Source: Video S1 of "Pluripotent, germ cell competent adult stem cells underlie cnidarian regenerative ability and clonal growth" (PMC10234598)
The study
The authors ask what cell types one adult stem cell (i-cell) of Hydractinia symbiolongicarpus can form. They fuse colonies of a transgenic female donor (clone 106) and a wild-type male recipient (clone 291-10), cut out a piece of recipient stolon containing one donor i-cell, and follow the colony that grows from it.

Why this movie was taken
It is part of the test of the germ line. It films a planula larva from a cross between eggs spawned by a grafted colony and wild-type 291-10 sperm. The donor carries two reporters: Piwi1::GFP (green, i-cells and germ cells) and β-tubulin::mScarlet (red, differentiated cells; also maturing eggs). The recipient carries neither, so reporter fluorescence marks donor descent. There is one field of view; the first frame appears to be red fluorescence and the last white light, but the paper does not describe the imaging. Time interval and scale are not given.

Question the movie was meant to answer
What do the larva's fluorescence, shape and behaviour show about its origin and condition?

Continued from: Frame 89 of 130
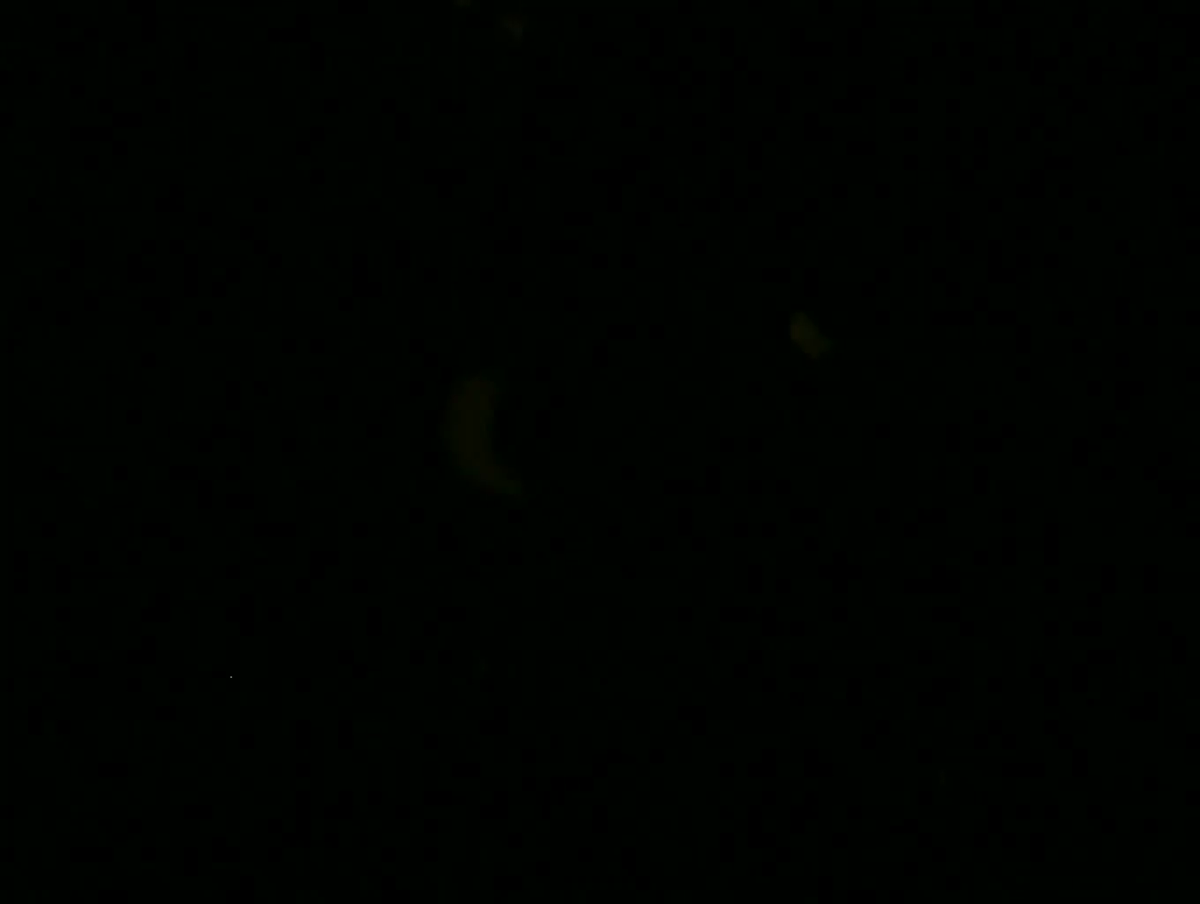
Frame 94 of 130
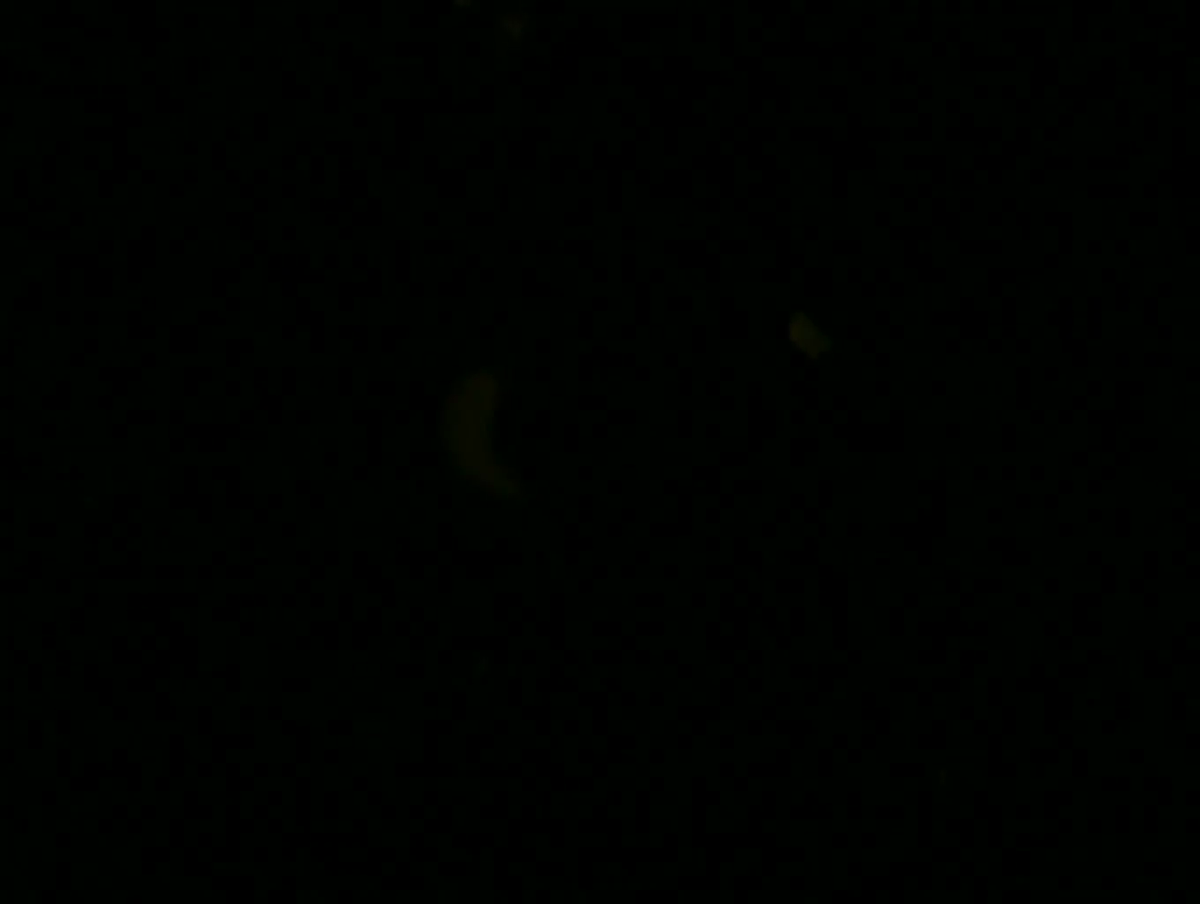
The larva keeps its crescent posture and barely moves. Its broad front may edge forward slightly at the start while the tail tip and debris stay put, but the shift is too close to the resolution of this very dark view to call a stretch or renewed gliding. A pause is plausible, since the larva paused earlier and then resumed, and holding a bend would need only sustained fibre shortening on the concave side.

The weak signal now holds steady in both larva and debris. This favours a settled dim light setting over the passing fade between views I suggested, and it argues against ongoing loss of reporter from the cells. The larva's remaining signal has a spectral mix similar to the debris, so it is probably autofluorescence, scattered light or leakage from a reporter. It cannot be assigned to Piwi1::GFP or β-tubulin::mScarlet and adds nothing new about donor descent.

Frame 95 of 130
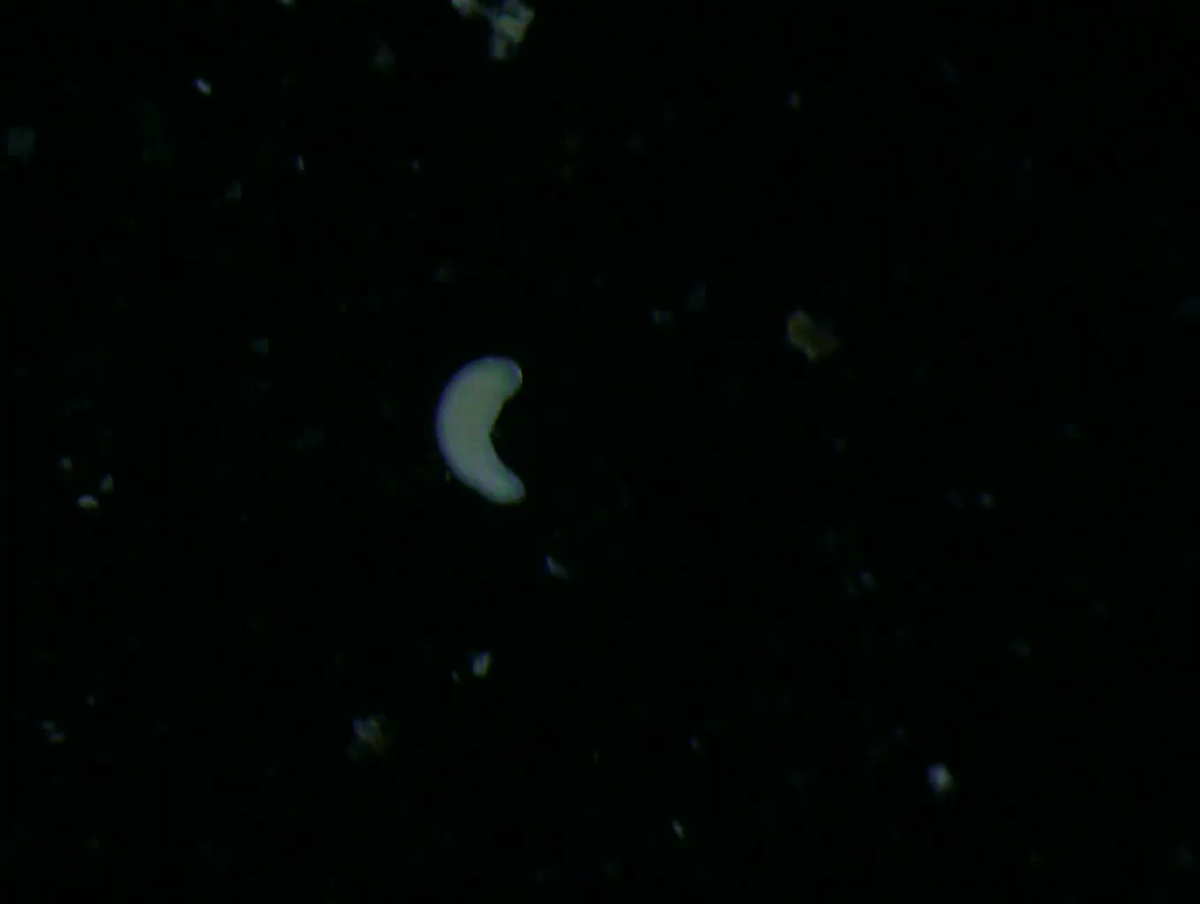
The larva is intact, and its body wall is smooth and continuous in what is now evidently the white-light view. A thin, more translucent rim surrounds a dense core, fitting an epidermis over a yolk-rich gastrodermis, although edge optics could contribute. *Hydractinia* planulae do not feed and live on egg yolk. The rim broadens into a clear cap at the front tip and, less distinctly, at the tail. The blunt aboral end of this species' larva holds a plexus of sensory neurons and is the end that attaches at settlement [PMC11014542], so a cap of clear tissue there fits an anterior pole, though nerve cells cannot be seen here. The concave side is kinked at mid-body, where the larva bends most sharply; a faint speck beside the kink may be a separate particle.

The front now reaches further, hooking toward the concave side. The tail tip lies where the dim view left it, so the body has hardly moved and the hook was probably there but too dim to see; a clear cap with little dense inner tissue would give little signal. The tail is still plainly narrower than the front, so the taper is real and not just weak signal.

Many particles visible here gave little or no signal before. Simple scattered light therefore explains the larva's strong fluorescence less well than reporter protein or autofluorescence.

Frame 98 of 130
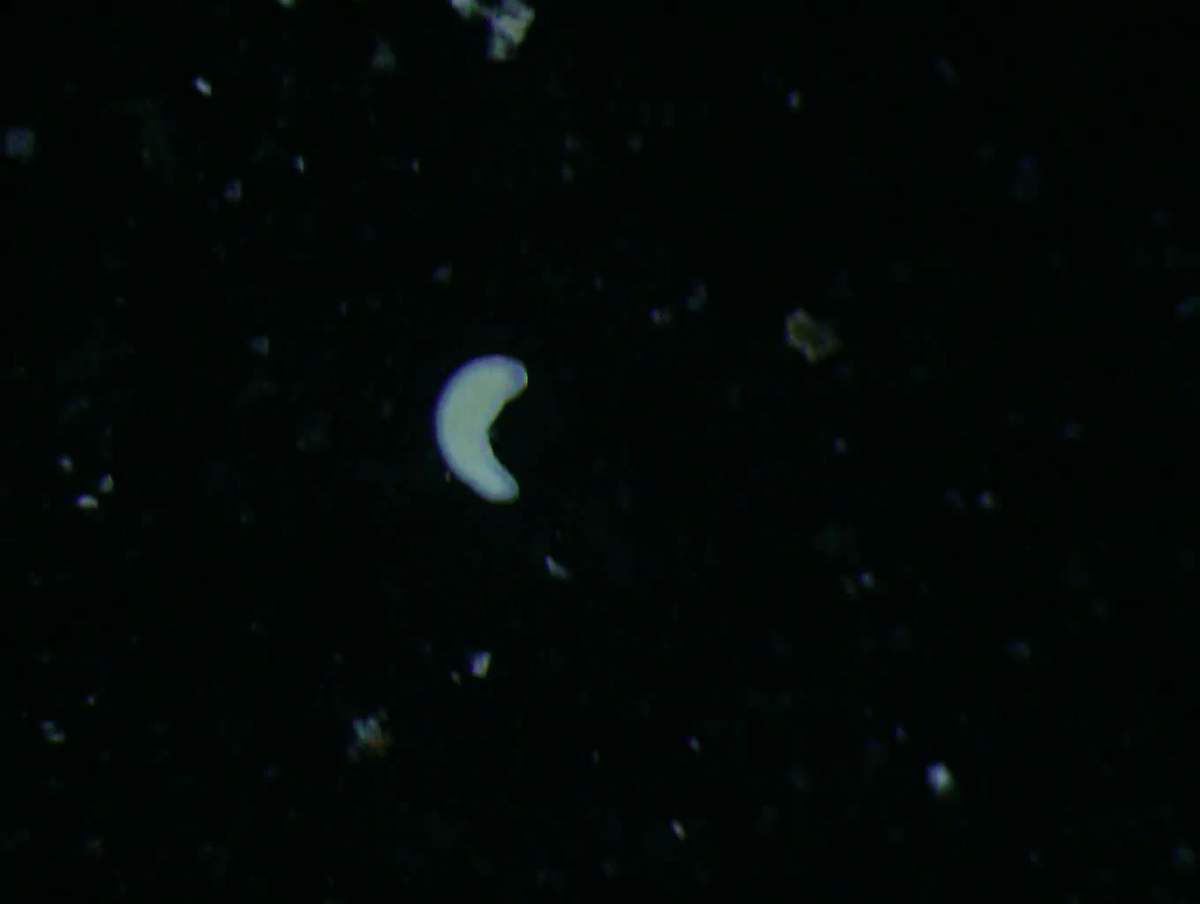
The larva slides forward a little along its own curve. Its hooked front extends by perhaps two percent of a body length further around the bend, and its tail tip draws in by a similar or slightly larger amount. The outer flank and nearby debris stay in place. Because both ends shift together with no clear change in length or thickness, gliding on unresolved epidermal cilia explains this better than a contraction wave. Fibres on the concave side probably hold the bend and set the path. The shift is small, but it suggests that the near-stillness in the dark view was at most a rest, and it again makes the hooked end the likely anterior.

The faint speck at the concave side stays put while the body slides past, so it is more likely a particle lying there than part of the epidermis. Larva and debris brighten together, which reflects stronger white light, not reporter expression.

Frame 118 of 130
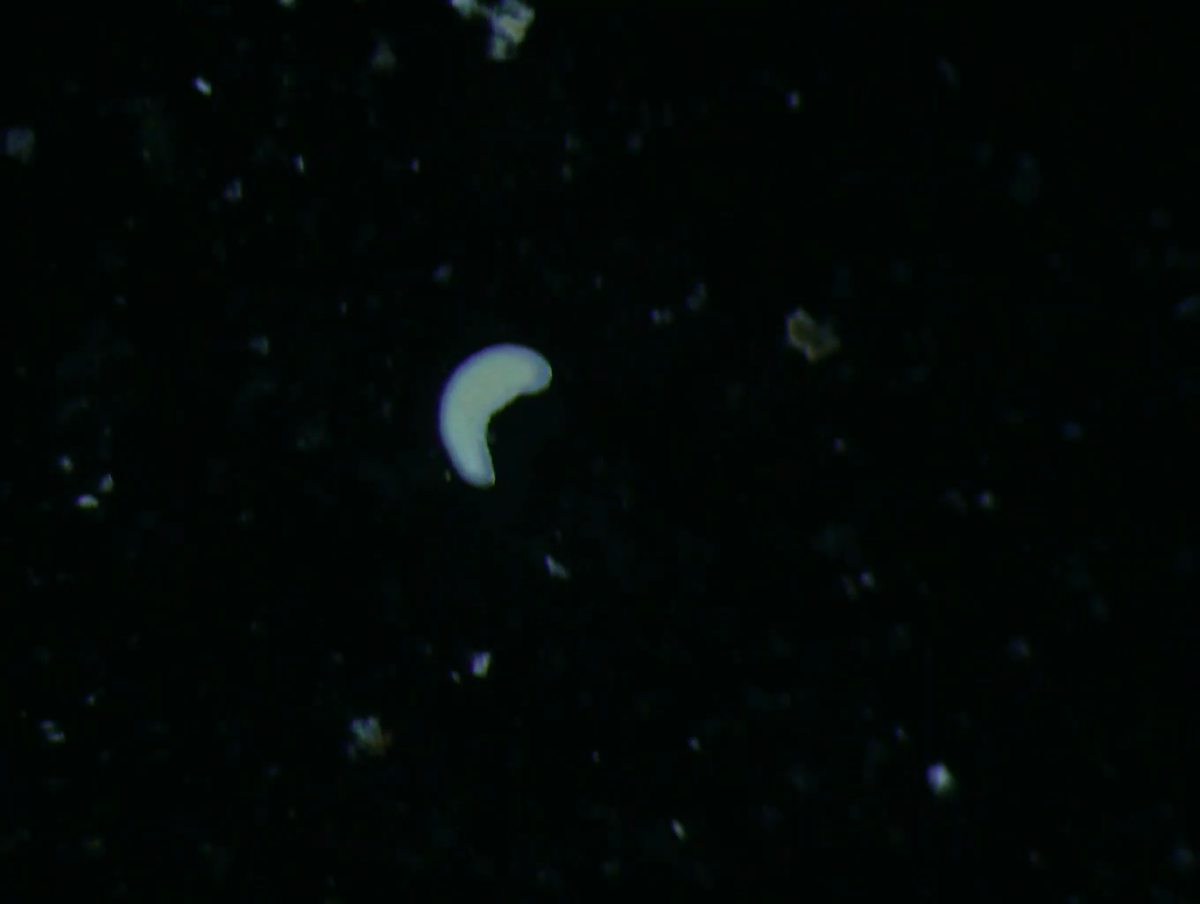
The larva keeps gliding forward along its own curve, now by roughly a tenth or more of its body length. Its front pushes ahead while the tail tip follows the trunk's path by a similar distance, and the debris stays put throughout. The still stretches at the start and near the end are repeated pictures, so they do not show the larva pausing, and its speed cannot be read. Because both ends travel together without a clear length change, drive from unresolved epidermal cilia remains the best explanation.

The front part opens outward, so the tightest bend lies nearer the tail. Fibres on the concave side are probably relaxing toward the front while shortening further back, which steers the body as it glides. The tail stays narrower than the rounded front, and the clear cap leads the movement, which supports reading it as the anterior pole. The tiny speck at the bend stays in place as the body passes, as a loose particle would.

This supports a living, coordinated larva, but white light adds nothing about its donor origin.

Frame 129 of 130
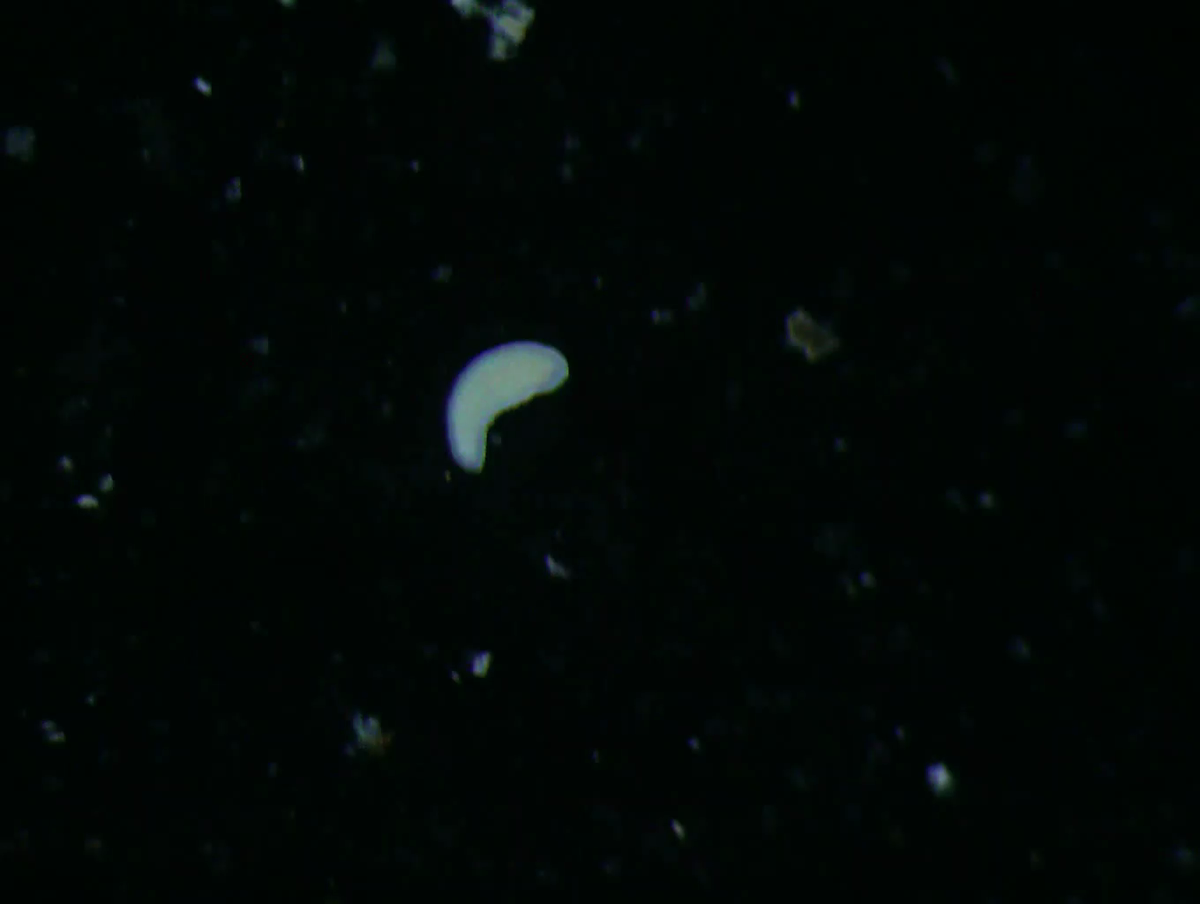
The larva keeps gliding forward and opens its curve as it goes. The front pushes outward while the tail tip draws in by a similar distance, nearly a tenth of the body length, and swings out of the hook. The largest shifts come in the last pictures, but with pictures unevenly spaced this need not be a real acceleration. Length and thickness change by no more than a few percent, so unresolved epidermal cilia remain the likely drive, with at most slight lengthwise contraction. Fibres on the concave side are probably relaxing, which turns the tight crescent into a wider bend, now sharpest toward the rear.

The speck at the bend now sits clear of the body wall, which confirms that it is a separate particle.

Taken together, the larva is intact, motile and able to bend and straighten actively. Its earlier β-tubulin::mScarlet signal, with wild-type sperm, points to a donor-derived egg. This movie does not show whether the larva makes the reporters itself, nor the identity of any i-cells.

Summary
This planula probably glides on epidermal cilia while contractile fibres in its epithelial cells bend and steer it. Neither cilia nor fibres are resolved. Times are frame numbers because the interval is unknown; many pictures are repeated, so speeds and short pauses cannot be read.

In frames 5–38 the larva uncurls from a crescent and advances with its broad, probably anterior, end first. By frame 41 it shortens slightly and is not advancing. Between frames 47 and 77 it shortens further, bends again and turns toward its concave side, with front or rear moving first at different times. Its tail draws in by about a seventh of a body length between frames 77 and 89, probably as it glides on. It barely moves in frames 89–94, when the view is very dark. In frames 95–129 it slides along its own curve, changing length by only a few percent, and opens the bend as its tail follows.

β-tubulin::mScarlet fills the whole body through frame 41. From frame 47 to at least 77 an apparent Piwi1::GFP signal is strongest in the trunk. The later loss of signal follows changes of illumination, so it does not show reporter loss. White light shows an intact body with a translucent rim around a denser core and a clear cap at the leading end.

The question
The movie answers this partly. Condition is clear: frames 5–41 and 95–129 show an intact, elongated larva that moves and changes its bend. It does not show whether the larva can settle or metamorphose.

Origin is well supported but rests on the cross. Sperm and recipient lacked reporters, so mScarlet (frames 5–41) and probable GFP (frames 47–77) point to an egg from the donor i-cell's descendants. Without an unlabelled control larva, autofluorescence is not fully excluded. Egg-loaded protein could mark even a larva that did not inherit the transgene, so inheritance, the larva's own expression and i-cell identity remain unproven.

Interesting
1. The larva's front swings the same way throughout the later movie (about frames 58–129). Planulae of this species gather at green and blue light but not red [PMC11014542], so the changing light could itself affect behaviour; biased ciliary drive, a persistent contraction or chance would also fit. The turning is clear, but its cause is uncertain with one larva. Tracking many larvae in infrared, with and without directional blue or green light, would separate these.

2. β-tubulin::mScarlet fills the body without visible tissue pattern (frames 5–41). Maternal loading is plausible, but broad larval expression, a view near its brightness ceiling or low resolution would look similar; confidence is low to moderate. Reciprocal crosses, genotyping single larvae and following mScarlet through metamorphosis would test it.

3. The apparent Piwi1::GFP signal is more concentrated in the body's core than mScarlet was, and weaker at the rim and both ends (frames 41 and 47, nearly the same posture). Thickness alone explains this less well. It could mark i-cells, which lie in the endoderm of Hydractinia larvae [PMC9449814], but egg-loaded GFP held with the yolk or yolk autofluorescence would also sit in the core; confidence is low. Confocal sections with Piwi1 and GFP antibodies, beside wild-type larvae, would show whether single i-cells carry the signal.

